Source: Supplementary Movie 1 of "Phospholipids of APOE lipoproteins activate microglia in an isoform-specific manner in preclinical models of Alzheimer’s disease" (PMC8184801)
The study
The authors collect native lipoproteins from astrocytes expressing human APOE3 or APOE4, mix them with amyloid β (Aβ), inject the mixture into mouse cortex, and test how microglia respond.

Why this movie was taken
To follow living microglia near injected Aβ in real time; this is the APOE3 case, and a companion movie shows APOE4. Anaesthetised 3-month-old male Cx3cr1-GFP mouse, in vivo two-photon imaging of parietal cortex through a craniotomy. Green: GFP in microglia (the line also labels peripheral mononuclear cells). Red: HiLyte Fluor 555-labelled Aβ, preincubated 24 h with APOE3 lipoproteins, injected about 300 µm deep; the red patch is the infusion site. Single panel. Per the methods, each frame is a projection of 11 slices 3 µm apart, one per minute for 80 min, begun soon after injection (mouse under the microscope within 5 min). About 0.4 µm per pixel; no clock or scale bar printed. Frames were aligned for drift, which probably explains the black borders.

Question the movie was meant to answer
How do microglia near the injected Aβ behave over time, in position, shape and contact with the infusion site?

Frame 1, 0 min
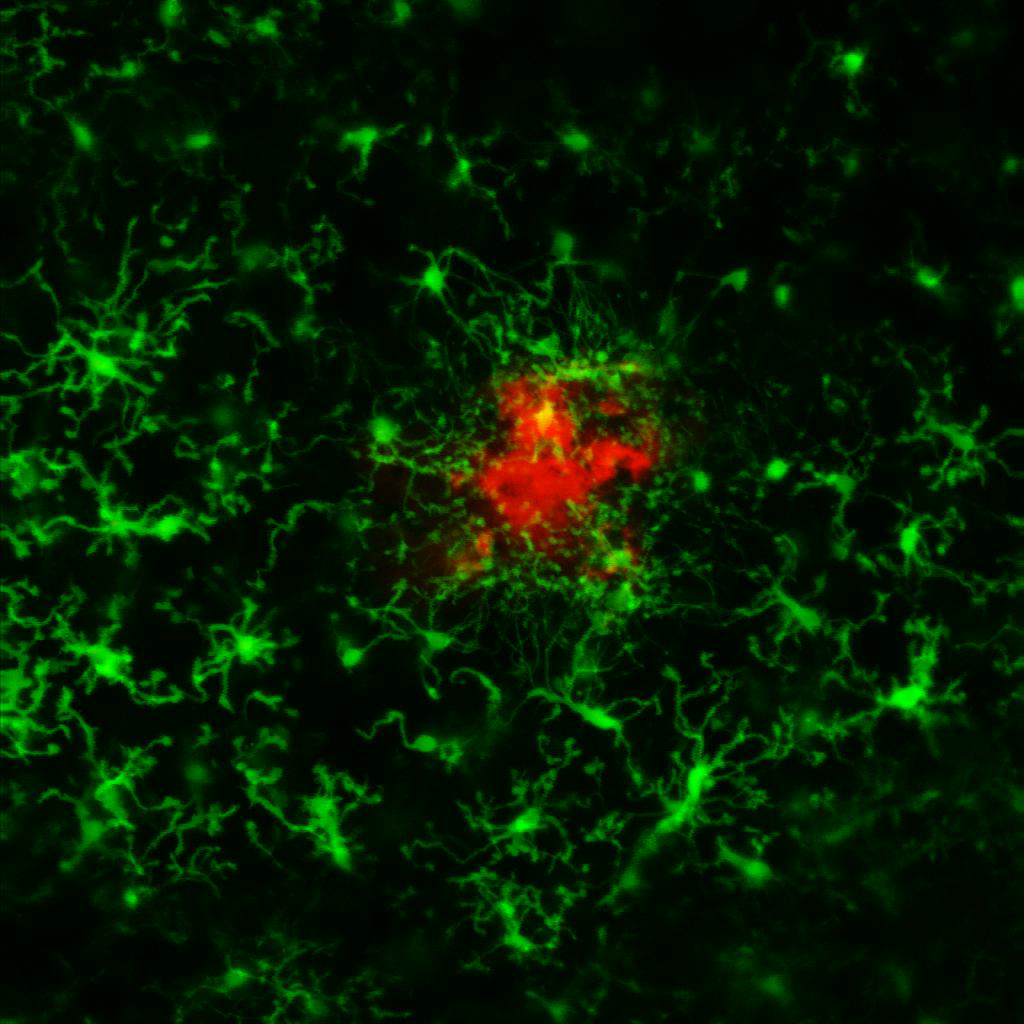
Microglia, the resident macrophages of the cortex, each hold a territory and survey it with fine, motile processes while the cell body stays put. In other work, ATP from damaged tissue acts on their P2Y12 receptors and draws processes toward an injury within minutes, whereas cell-body migration takes hours; Aβ and lipoproteins can also be bound and taken up through receptors such as TREM2. Here a deposit of labelled Aβ, preincubated with APOE3 lipoproteins, has just been placed among GFP-expressing microglia, to test whether they reach toward it, enclose it, move to it or clear it.

The response is already under way. Microglia around the deposit are polarised: long, thin processes from several cells converge on it and end in a dense, bulbous-tipped mesh at its edge, while most recognisable cell bodies remain outside. Farther away, microglia keep branches on many sides, as surveying cells do. The needle wound probably supplies much of this early attraction, so the frame cannot credit Aβ or APOE3 alone. A few rounded cells with few visible processes could be microglia cut by the imaged slab or peripheral mononuclear cells. GFP overlaps Aβ in places, but a projection through about 30 µm cannot separate uptake from cells lying above or below.

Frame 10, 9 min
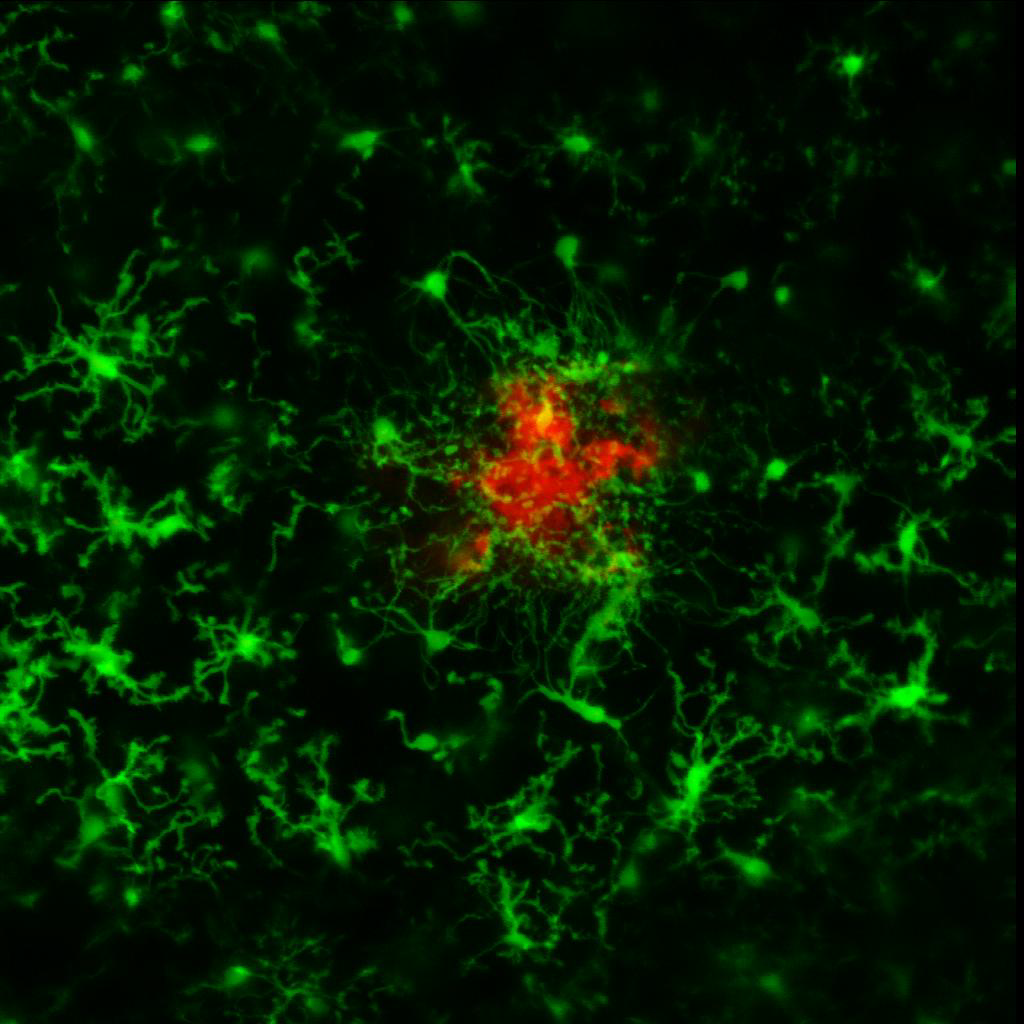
Microglia are extending their arms into the Aβ rather than moving toward it. Over nine minutes GFP-bearing tips spread inward from the rim, so the lower and central deposit, nearly continuous Aβ before, is now threaded with fine processes and bulbs. The build-up is gradual. The neighbour just below the deposit now shows a thicker, brighter bundle of processes running to its edge, while its body and the other recognisable bodies hold position. This speed fits actin-driven process extension, probably guided by purines from the injured tissue, and would increase the membrane available to bind Aβ.

More distant microglia remodel their branches without a consistent turn toward the deposit, suggesting ordinary surveillance beyond the strongest cue. The Aβ patch looks more mottled but keeps its outline; interposed processes, bleaching or early uptake could explain that, so it is not evidence of clearance. A few cells, such as one above the deposit, came into clearer view, probably through a small focal shift, which could also contribute to the apparent infiltration.

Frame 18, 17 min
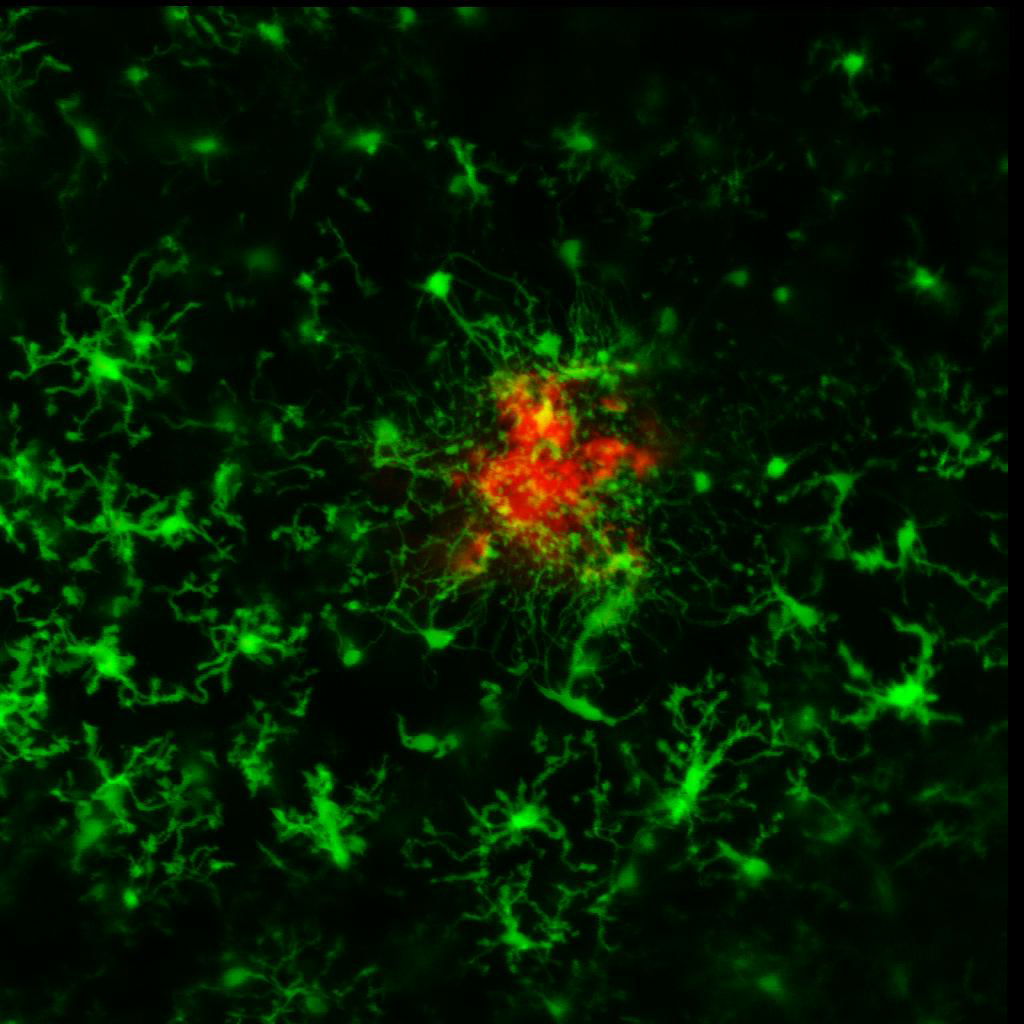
Microglia are still pushing into the Aβ. The middle of the deposit, empty of processes at the start, keeps filling with fine GFP-bearing tips at nearly the pace of the first nine minutes, while the rim mesh and the fan from above hold their contact. A steady advance fits actin-driven extension toward a cue that has not yet faded; after laser injury in living cortex, processes also keep moving toward the damage for tens of minutes (PMC7769883).

The neighbour just below has begun to follow its own bundle. Its elongated body draws in its trailing end by about 8 µm, and the brightest part of the body shifts about 5 µm toward the root of the bundle, while most other bodies stay within a few micrometres. This looks more like rounding up or an early body shift than a focus change. Near the centre, a two-legged GFP-bearing structure now forms a smoother arch, perhaps a process wrapping an Aβ clump, though the projection cannot show engulfment.

Farther out, one cell well below and to the left of the deposit withdraws a long arm and becomes more compact, while a nearer neighbour's branches become shorter and more knobbly. These changes fit surveillance or mild activation. In the last minute or so, a star-shaped cell left of the deposit sprouts bulbous tips on its deposit-facing side. Aβ largely keeps its outline, so clearance is not evident.

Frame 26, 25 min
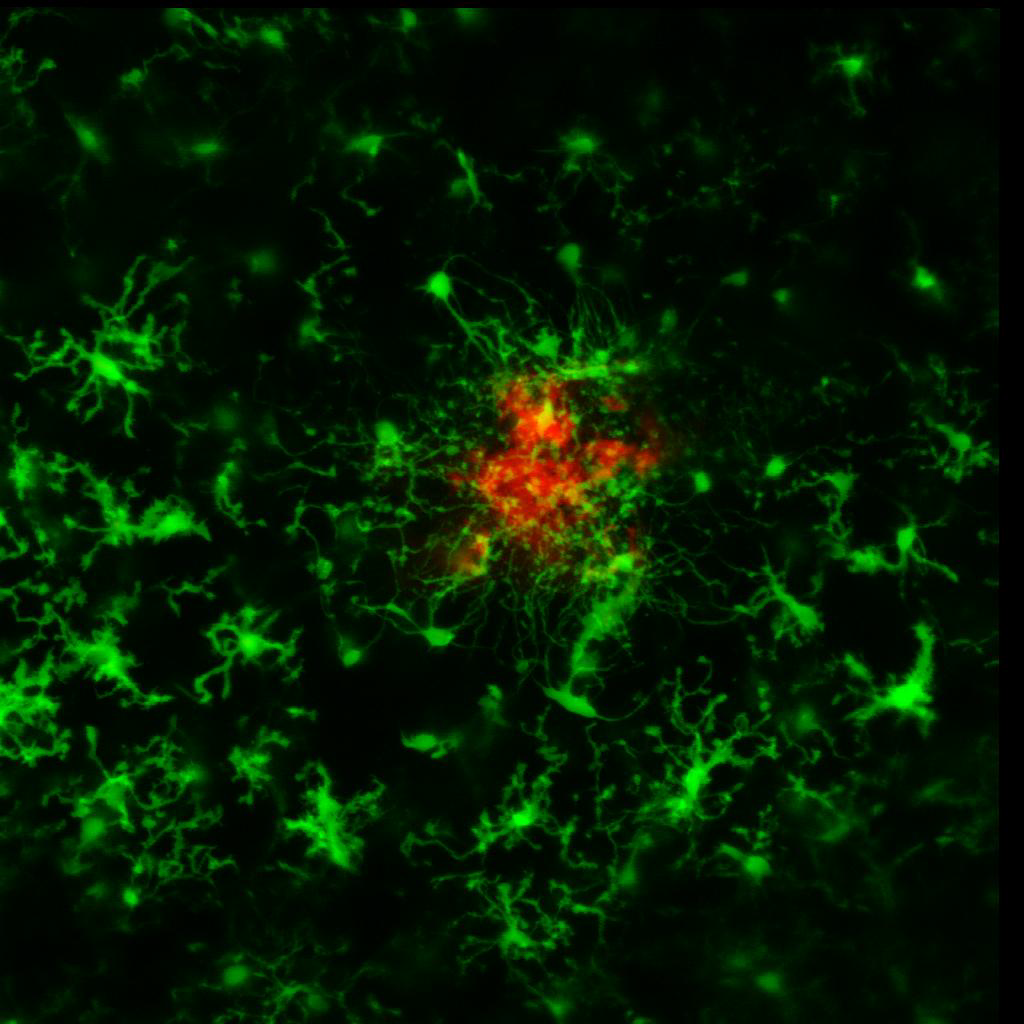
Microglia left of the deposit have just converged on a new point that carries no visible labelled Aβ. From about 16 min, bulbous tips bloom from the star-shaped cell there and from a curved process above it. By 20 min they meet in the gap between the cells, roughly 40 µm short of the Aβ, and within the next few minutes an arm from a cell already touching the deposit bends toward the same spot. The star-shaped cell then pulls most of these branches back, yet by 25 min a compact knot of GFP-bearing processes remains at the meeting point, joined by a thin beaded process to a small round cell below. The cell bodies do not move.

Tips arriving from several directions within minutes suggest a brief local cue rather than a weak signal spreading from the deposit. In other work, focal ATP draws processes this way through P2Y12 (PMC7769883). A dying cell, small leak or laser damage could supply it, but none is visible.

At the deposit, inward spread levels off from about 20 min, while processes thicken along its right flank. The neighbour below keeps its bundle as its body creeps a further 2 µm or so toward the bundle's root. The central arch is less distinct, which weakens the suggestion of wrapping. Aβ looks duller and more mottled; bleaching, focus or dispersal could explain this as well as uptake.

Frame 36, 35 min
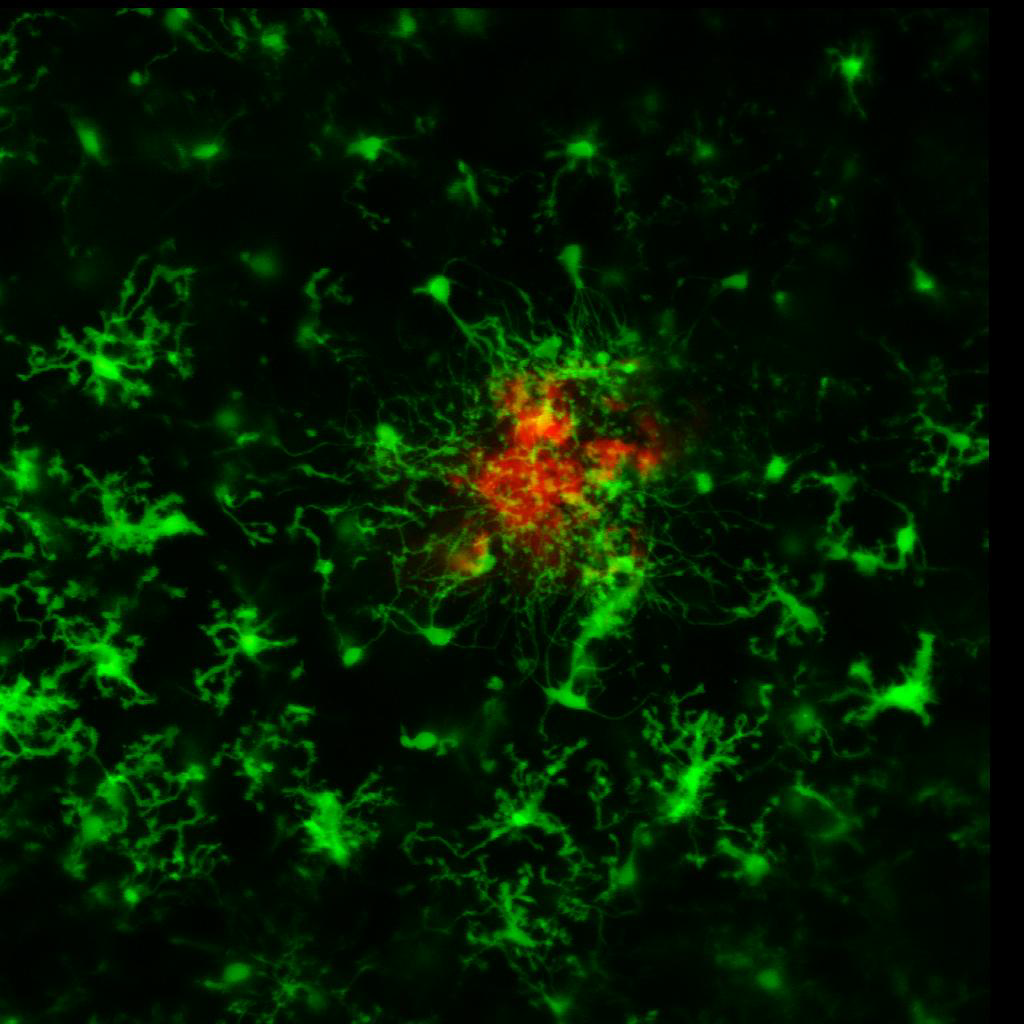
Microglia beside the Aβ keep their processes committed to it, and one is drawing its body in behind them. The neighbour just below retracts its trailing end again and changes from a spindle to a more compact body at the root of its bundle, about 5 µm farther along over these ten minutes and about 16 µm from where it began. Most other bodies near the deposit stay within a few micrometres, so this is one cell's change rather than general migration. A strongly anchored process under tension could pull the body forward, but rounding up within an elongated cell would look similar. The rim mesh persists, processes keep thickening on the deposit's lower right, and the fan from the cell just above is easier to trace to its body, though a slight focal change could help.

Well to the left of the deposit, one microglia shortens its outward arms and becomes more compact. Between it and the deposit, a thick process thins and forks toward the Aβ, and the small knot left by the earlier convergence remains. Below and left, a stubby cell grows a curved branch, while its neighbour withdraws a thick arm and puts out finer twigs. This mix suggests local actin turnover rather than a spreading recruitment wave, and weakens my suggestion of general activation, since some cells are regrowing fine branches. The main Aβ mass keeps its outline, so there is still no clear sign of clearance.

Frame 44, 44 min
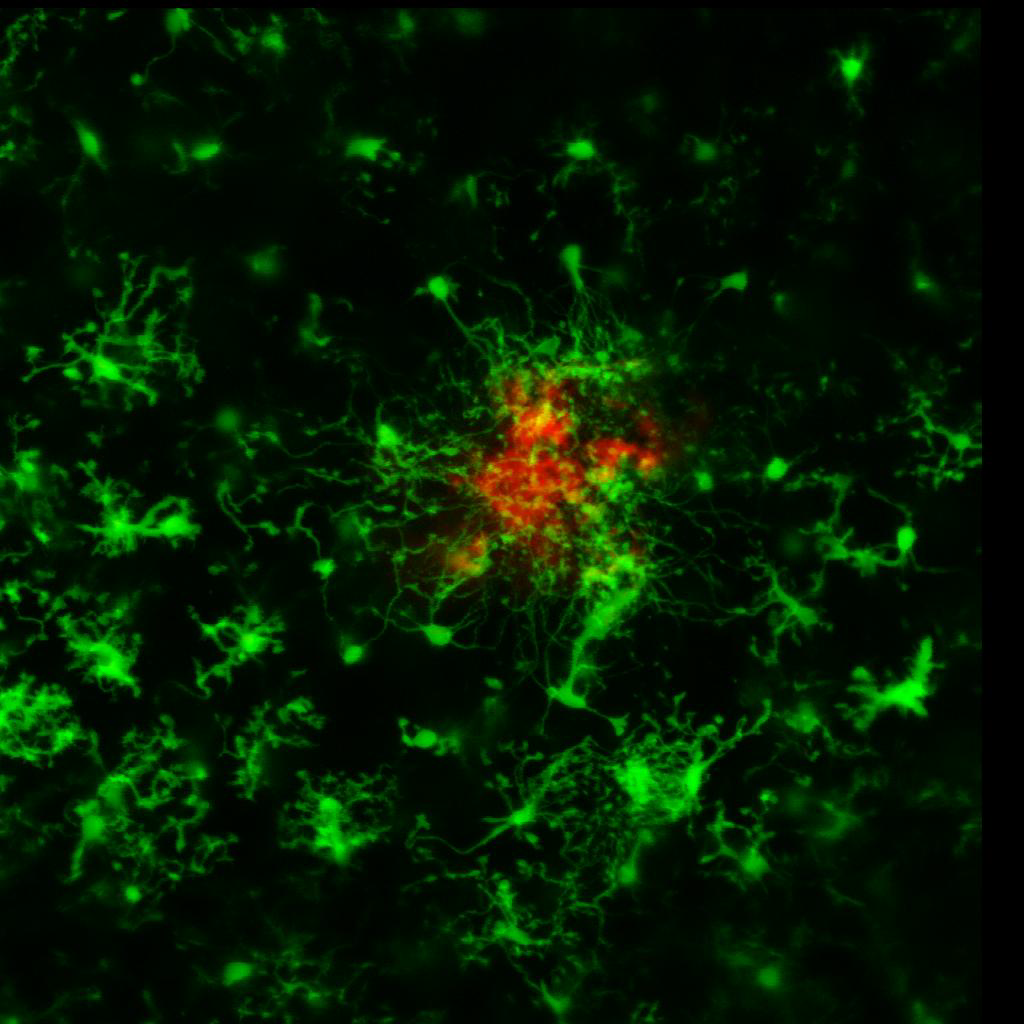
Microglia below the deposit, on its right-hand side, have mounted another very local response to a target with no visible labelled Aβ. Little changes until about 38 min. Then bulbous tips fill the gap between two neighbouring cells, and by 43-44 min processes from several sides have condensed into a dense, bright clump beside the right-hand cell, which sends a basket of curved processes onto it. No cell body was visible at that spot beforehand, and the clump gathers from the arriving tips within about four minutes while neighbouring bodies stay in view, so it is probably packed processes around a small target rather than a cell coming into focus. The left-hand cell redirects branches toward it while its body stays put. The neighbour holding the thick bundle on the Aβ also extends a new arm away from the deposit toward this site, ending in a swollen tip, so one cell can serve two targets.

This abrupt convergence resembles P2Y12-guided responses to local ATP in other work (PMC7769883), and repeats on a larger scale the convergence seen left of the deposit at about 20 min. A dying cell, small vessel leak or laser damage could be the source, but none is visible. Distant cells therefore remain able to respond when a strong cue arises nearby.

Contacts at the Aβ persist, processes on its lower right keep thickening, and its main outline is unchanged.

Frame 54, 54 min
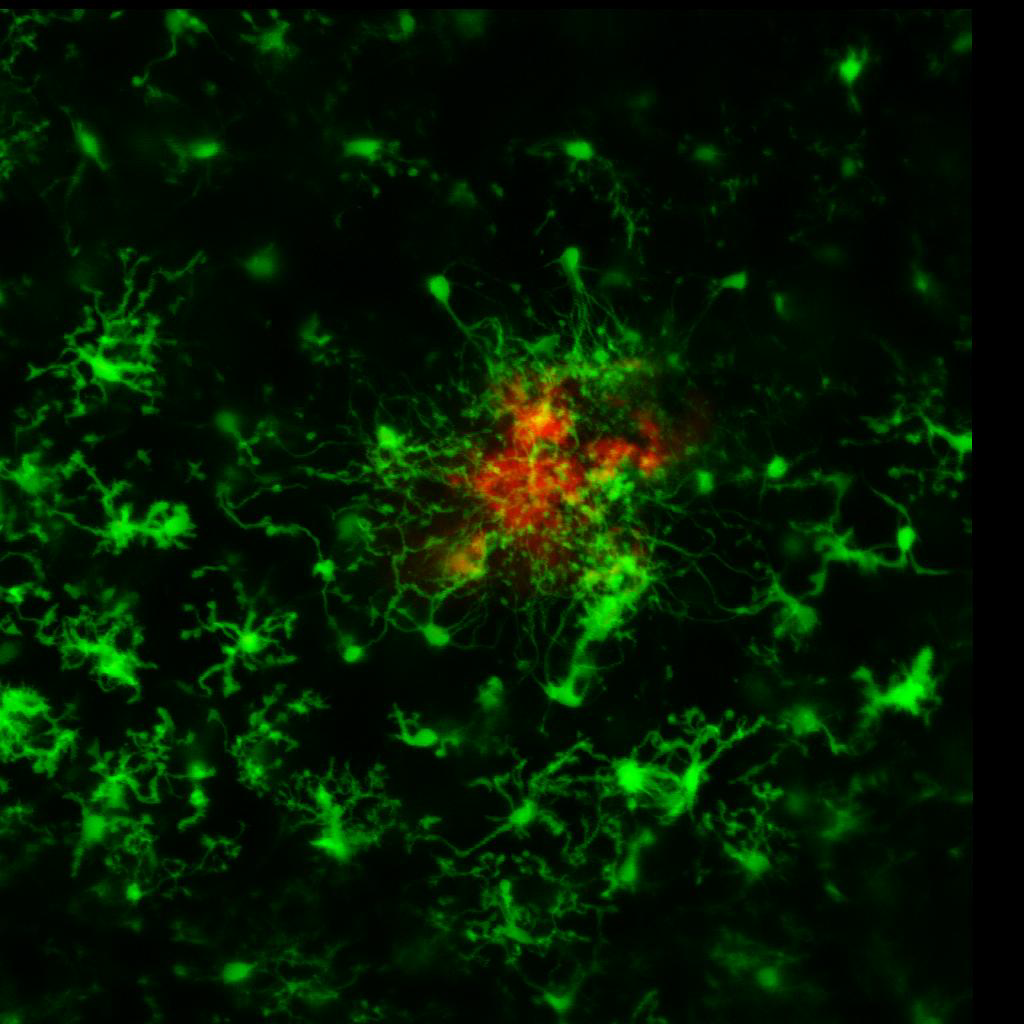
The microglia are partly standing down from the target below the deposit while keeping hold of the Aβ. The loose mesh of tips between the two cells stays dense until about 49 min, then opens, leaving fewer, separate branches by 54 min. The bundle-bearing neighbour withdraws its new arm by about 49 min while its bundle stays on the Aβ. Commitment at the target itself lasts, however: the bright clump tightens by 48 min and then fills out again, the right-hand cell keeps its basket of curved processes on it, and the left-hand cell keeps a jointed arm ending there. Since the clump formed from converging tips, it is more likely a knot of processes, perhaps enclosing something small, than a cell body.

A brief purine release that was then degraded could explain why the recruited tips retreat, while contact with the target holds those already attached. At the Aβ, adhesion to the deposit or continuing injury signals could likewise stabilise contact; the movie cannot separate these.

To the lower left, one microglia spreads more branches around its body and another keeps a fine, shifting arbor, further weakening the idea of general activation. Bodies near the Aβ stay put over this interval, the bundle-bearing one now compact at the root of its bundle. The main Aβ outline shows no clear clearance.

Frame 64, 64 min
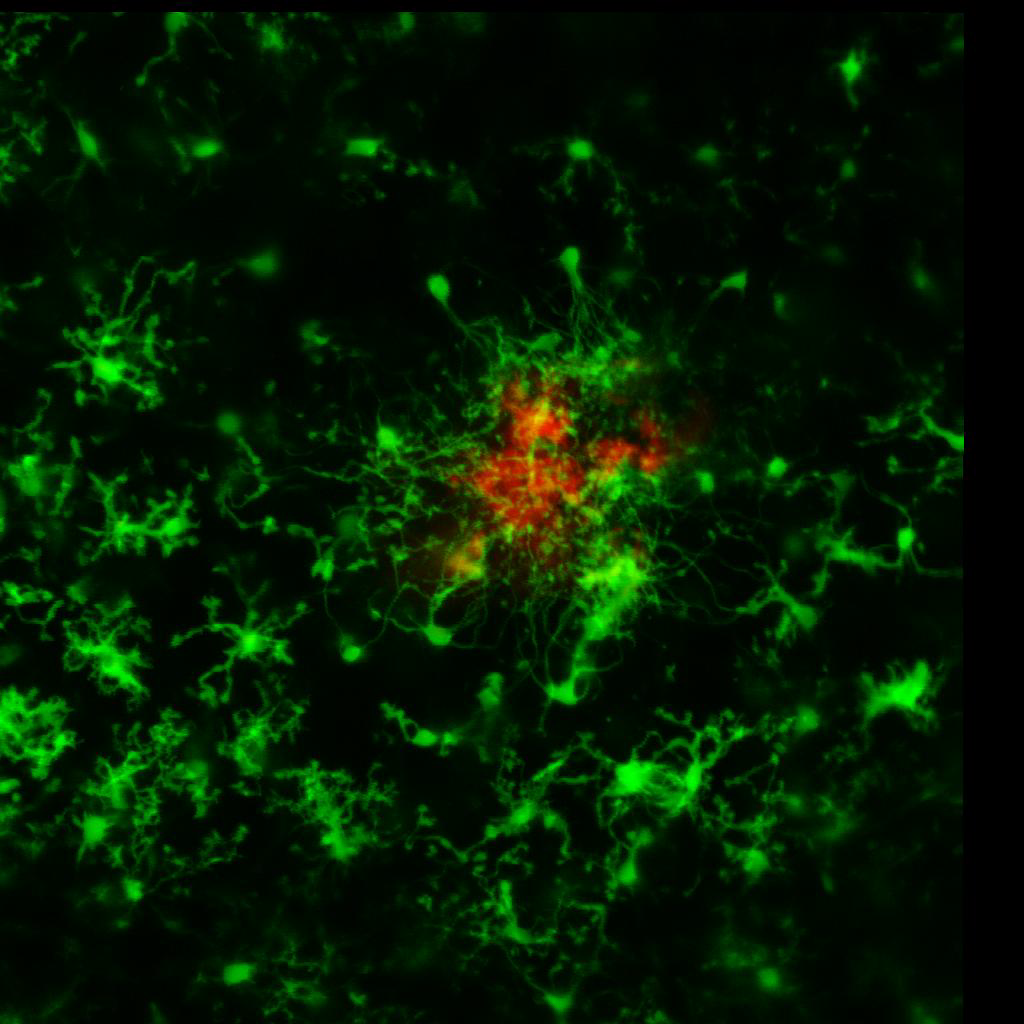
Microglia touching the Aβ stay committed to it while cells farther left keep rebuilding their branches in place, so the response now looks like a settled contact zone beside ordinary surveillance. The rim mesh, the fan from above and the thick bundle from below all persist, and nearby bodies hold position. The bundle's far end continues to thicken slowly at the deposit's lower right.

To the left, one microglia gradually opens a dense, ruffled lobe into separate knobbly branches between about 57 and 64 min. Nearer the deposit, a star-shaped cell lengthens an arm away from the Aβ by 59 min and keeps it, which argues against a strong attractive cue there. A long, thin process running toward the deposit's left side loses its continuity from about 61 min, through retraction or by leaving the imaged slab. These opposite changes suggest that each cell regulates its own actin locally.

At the target below the deposit, the clump stays bright and if anything broadens, still held by the right-hand cell's basket of processes and by one jointed arm from the left-hand cell, without a new wave of tips. The attracting signal may be spent while the contact it set up persists. The main Aβ mass keeps its outline, so an hour of contact has brought no visible bulk clearance, though small-scale uptake could go unseen.

